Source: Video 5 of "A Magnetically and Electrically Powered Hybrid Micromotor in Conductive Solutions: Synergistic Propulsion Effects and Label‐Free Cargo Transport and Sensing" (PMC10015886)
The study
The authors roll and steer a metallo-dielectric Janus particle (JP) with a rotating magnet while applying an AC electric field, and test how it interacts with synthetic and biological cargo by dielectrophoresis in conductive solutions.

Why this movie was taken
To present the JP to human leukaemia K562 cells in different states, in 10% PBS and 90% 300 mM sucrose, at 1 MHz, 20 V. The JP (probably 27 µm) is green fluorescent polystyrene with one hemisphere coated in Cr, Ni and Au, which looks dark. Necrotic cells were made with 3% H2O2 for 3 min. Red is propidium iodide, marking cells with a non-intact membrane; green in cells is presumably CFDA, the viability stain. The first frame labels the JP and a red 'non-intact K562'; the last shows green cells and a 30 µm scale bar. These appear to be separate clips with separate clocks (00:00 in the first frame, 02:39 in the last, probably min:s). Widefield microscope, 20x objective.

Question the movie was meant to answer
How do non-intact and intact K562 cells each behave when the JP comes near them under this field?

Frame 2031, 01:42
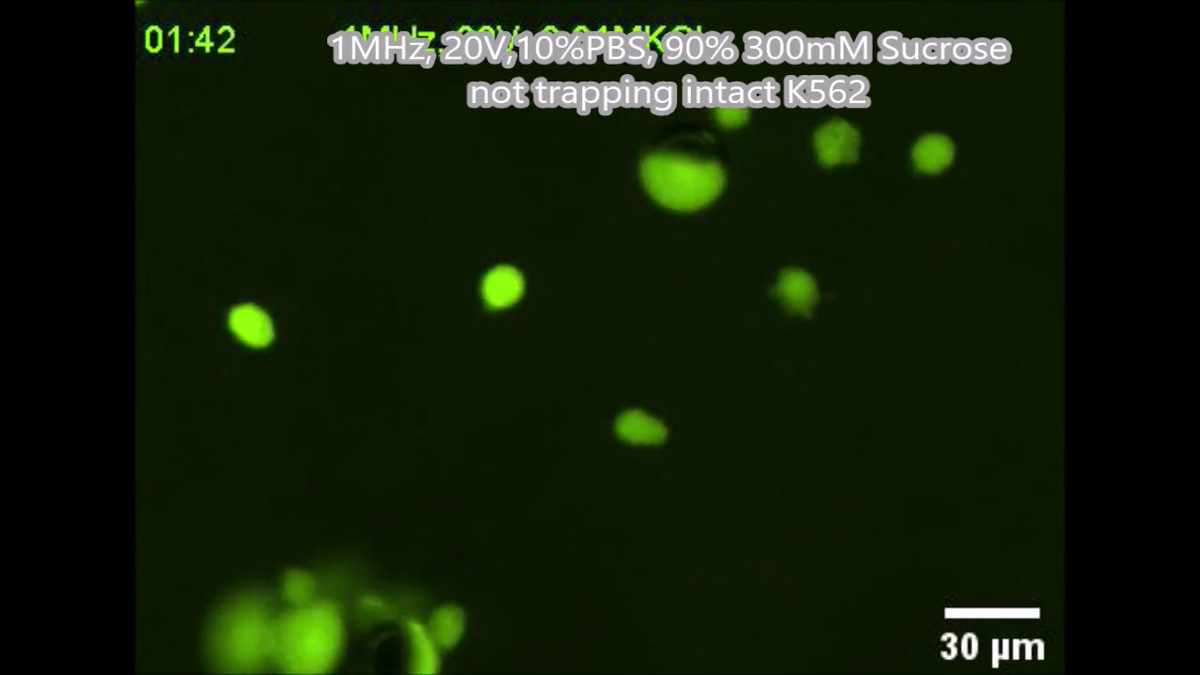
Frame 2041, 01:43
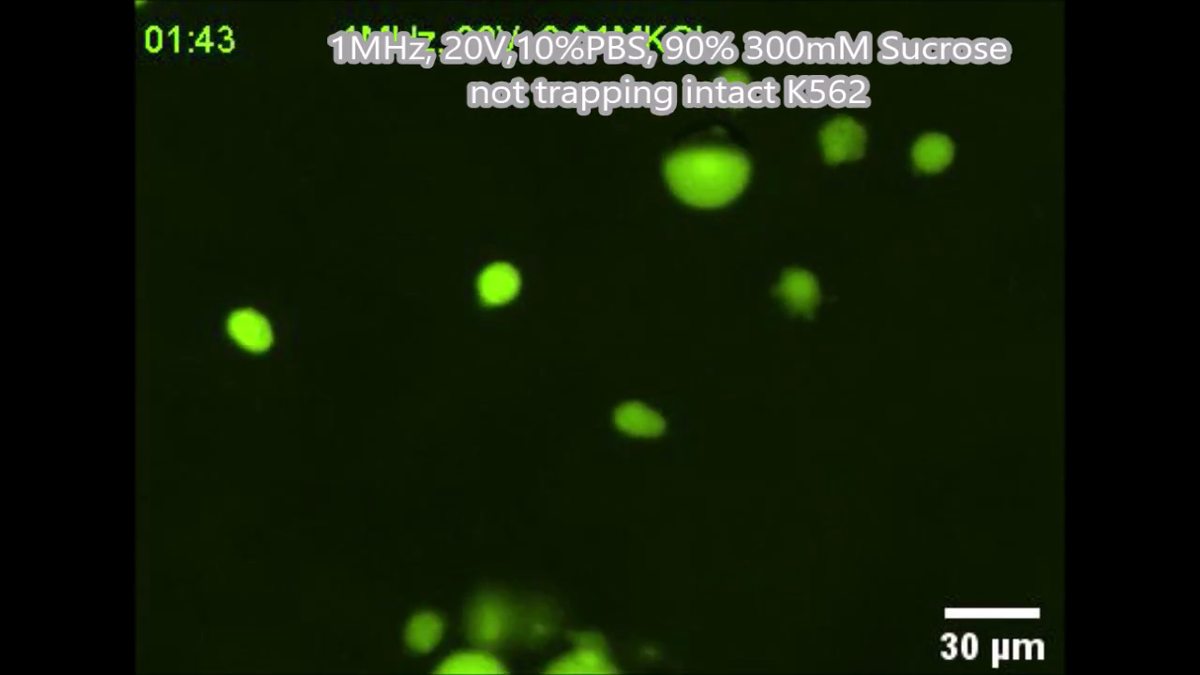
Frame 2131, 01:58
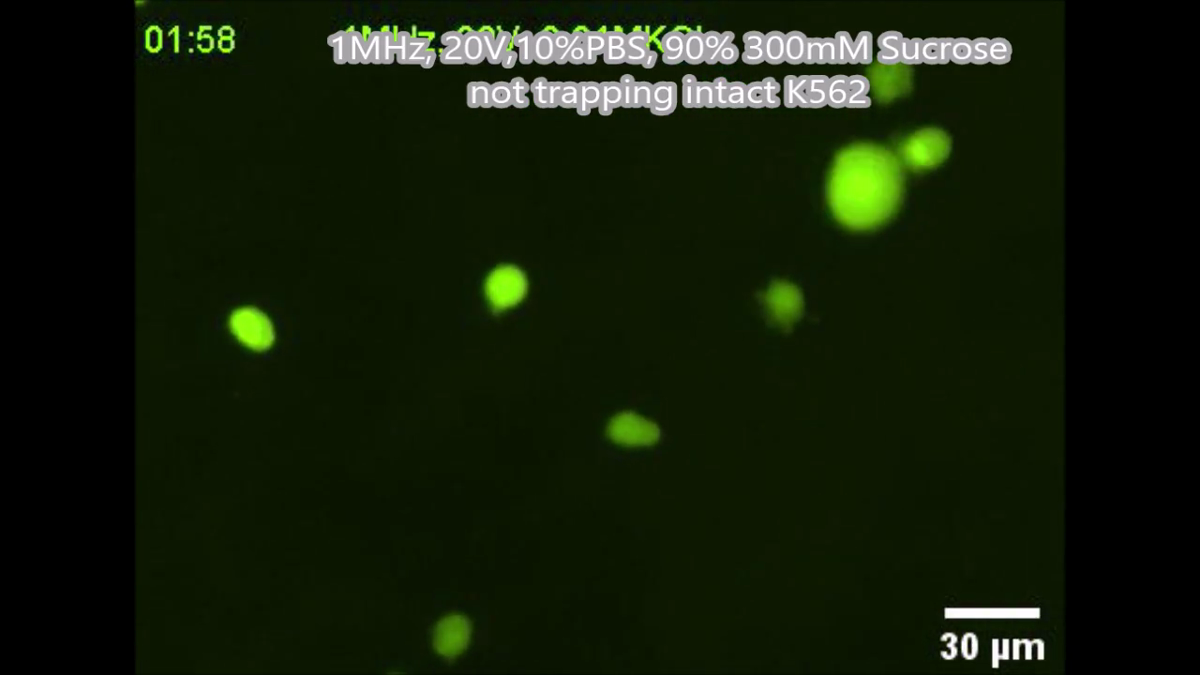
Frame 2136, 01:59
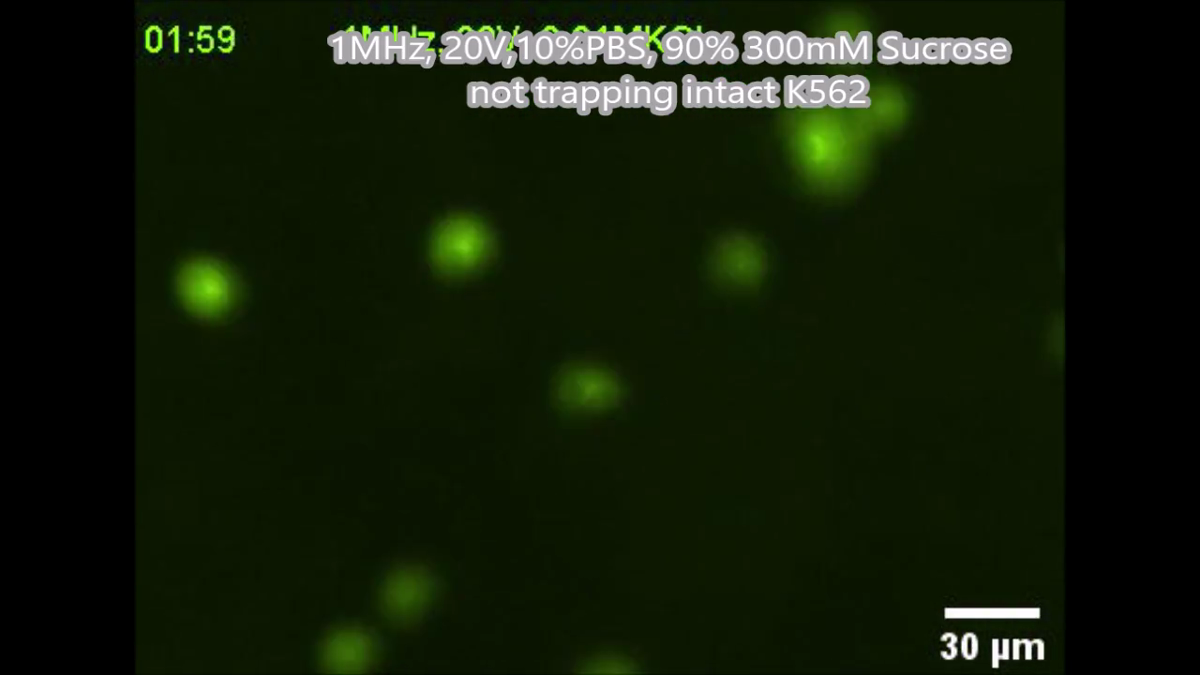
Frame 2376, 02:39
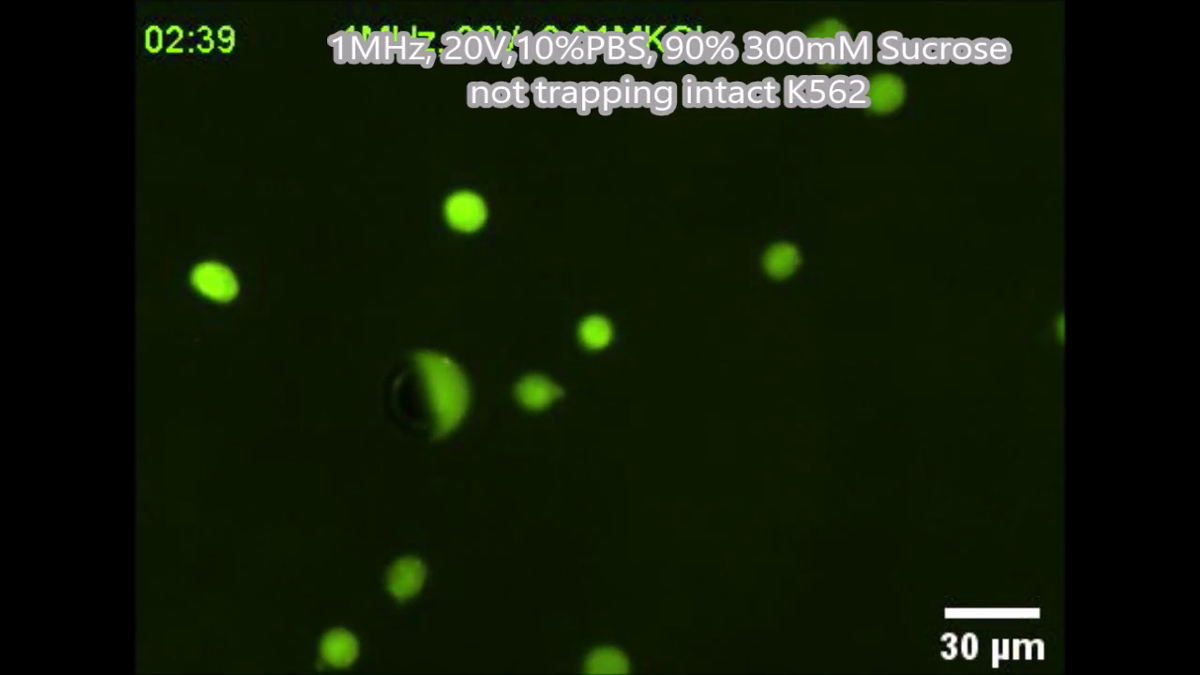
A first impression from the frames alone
Intact cells end up beside the bare polystyrene half, opposite the damaged cell's holding side. Seen: the circling intact cell emerges on the polystyrene side at about 02:02. The formerly spiky cell appears there by about 02:21, is close to or touching it at 02:28, and is still behind that side at 02:39. The damaged cell stayed beside metal. Established physics: in a vertical field the side of an insulating sphere is a strong-field zone, whereas the side of a metal one is weak. Inference: ion-rich cells may have a shallow, leaky positive-DEP preference for polystyrene, so the JP could sort the two states to opposite faces rather than simply trap one. Against this, the tailed bright cell near the polystyrene side was pushed away earlier.

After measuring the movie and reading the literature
Two intact cells briefly pass the plastic side
Two intact leukaemia cells pass beside the bare plastic half of the rolling particle late in the clip, for about 3 and 7 seconds, and then fall behind, while none of 81 contact samples over the preceding minute was on the plastic side, so no preference for plastic is shown.

The question was whether intact K562 cells prefer the plastic half of a rolling metal-plastic particle, opposite the metal side where a damaged cell is held. The decisive tests cannot be run here: no intact-cell field-off clip exists, and no clip parks the particle with a cell at its plastic side while the field is switched. Everything about cause is inference.

What is seen is modest. Two intact cells contact the plastic side, one for about 3 s and one for about 7 s. The second arrives from the metal side: it slides to the seam, loses focus, passes behind or under the particle and emerges on plastic. Both then fall behind, and the second does not approach again when the particle nearly stops.

The rest of the recording points the other way. Of 81 contact samples in the preceding minute, 66 were at metal, 15 at the seam and none at plastic; the late window gives 16 plastic, 4 seam and 11 metal of 31. These are repeated samples of a few episodes. I added one test: a bright tailed cell faced the plastic pole for about 27 s and was not captured, its distance going from 33 to 37 um. At that range a weak force might be invisible, so this does not exclude a contact-range trap.

Flow explains much of this, though not provably. A cell about 40 um away was dragged some 17 um without contact, while three of four distant cells hardly moved. The tailed cell stepped in time with the particle. With the field off, a damaged cell also stayed near the tumbling particle beside both faces. Against this, the trailing cell was often to the side rather than directly behind, and weak attraction could be adding to the drag.

The physics proposed by the reader is already in the paper. Figure 4B places positive dielectrophoresis at the plastic equator and negative at the metal equator. Figure 6D shows viable cells positive and necrotic cells negative at 1 MHz in this medium, with essentially no viable cells trapped in Figure 6B. Bacteria are the demonstrated plastic-side cargo. In other conditions intact cells sit at metal or are captioned as repelled from plastic.

So a brief plastic-side passage by two cells is real; a resting place there is contradicted, and a preference is unsupported. The nearest opened work is the source itself, and what remains unreported is only that brief passage.

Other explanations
(1) Shallow positive DEP to the PS equator, as a contributor (about 20%). For: Fig 4B puts the pDEP trap there and Fig 6D shows viable cells pDEP at 1 MHz in 10% PBS; the spiky cell stayed about 7 s. Against: 0 of 81 earlier contacts at PS; no closing in 27 s of PS exposure by the tailed cell or when the JP nearly stopped (both at 31-37 um, where DEP may be too weak to see, so these do not exclude a contact-range trap); 2 of 2 contacts lost.
(2) Weak negative DEP at metal (about 10%). For: 66 of 81 early contacts at metal. Against: Fig 6D gives pDEP at 1 MHz; metal was the side facing that cell, so approach alone may explain it.
(3) Image shift, refocus or tracking error (under 5% for the late passage). For: refocus at 2125-2165; one tracker jump. Against: 2225-2321 is continuous in the montage.

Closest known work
Nearest opened: PMC10015886 (the source): same two-face DEP principle and the same pDEP sign for viable cells at 1 MHz; PS-side trapping is demonstrated only for bacteria. Left as new: only the unreported brief passage of 2 intact cells beside PS, which does not show sorting. PMC5823901 (opened, passages): same family of Janus carriers; selective pDEP of one bead type and nDEP of another, with beads gathering at metal or under the particle, not PS. PMC11279304 (word search returned only reference-list text; abstract read): electroporation at a Janus microelectrode, no face sorting in the abstract. PMC9586970 (not opened, abstract only): flows around surface rollers. The source's reference 67 (K562 pDEP and electroporation on a JP) was seen only as cited.

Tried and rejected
Tracking of the spiky cell through 2249-2265 jumped to a neighbour; re-seeded and checked by montage. Field-off distances were from the PS patch, not the JP centre, so that clip is judged by eye. The first reader's remark that the tailed cell was pushed away is not clearly borne out: it moved with the JP, with no clear net radial motion. Sample counts are not used as a significance test. No field or flow simulation was made.

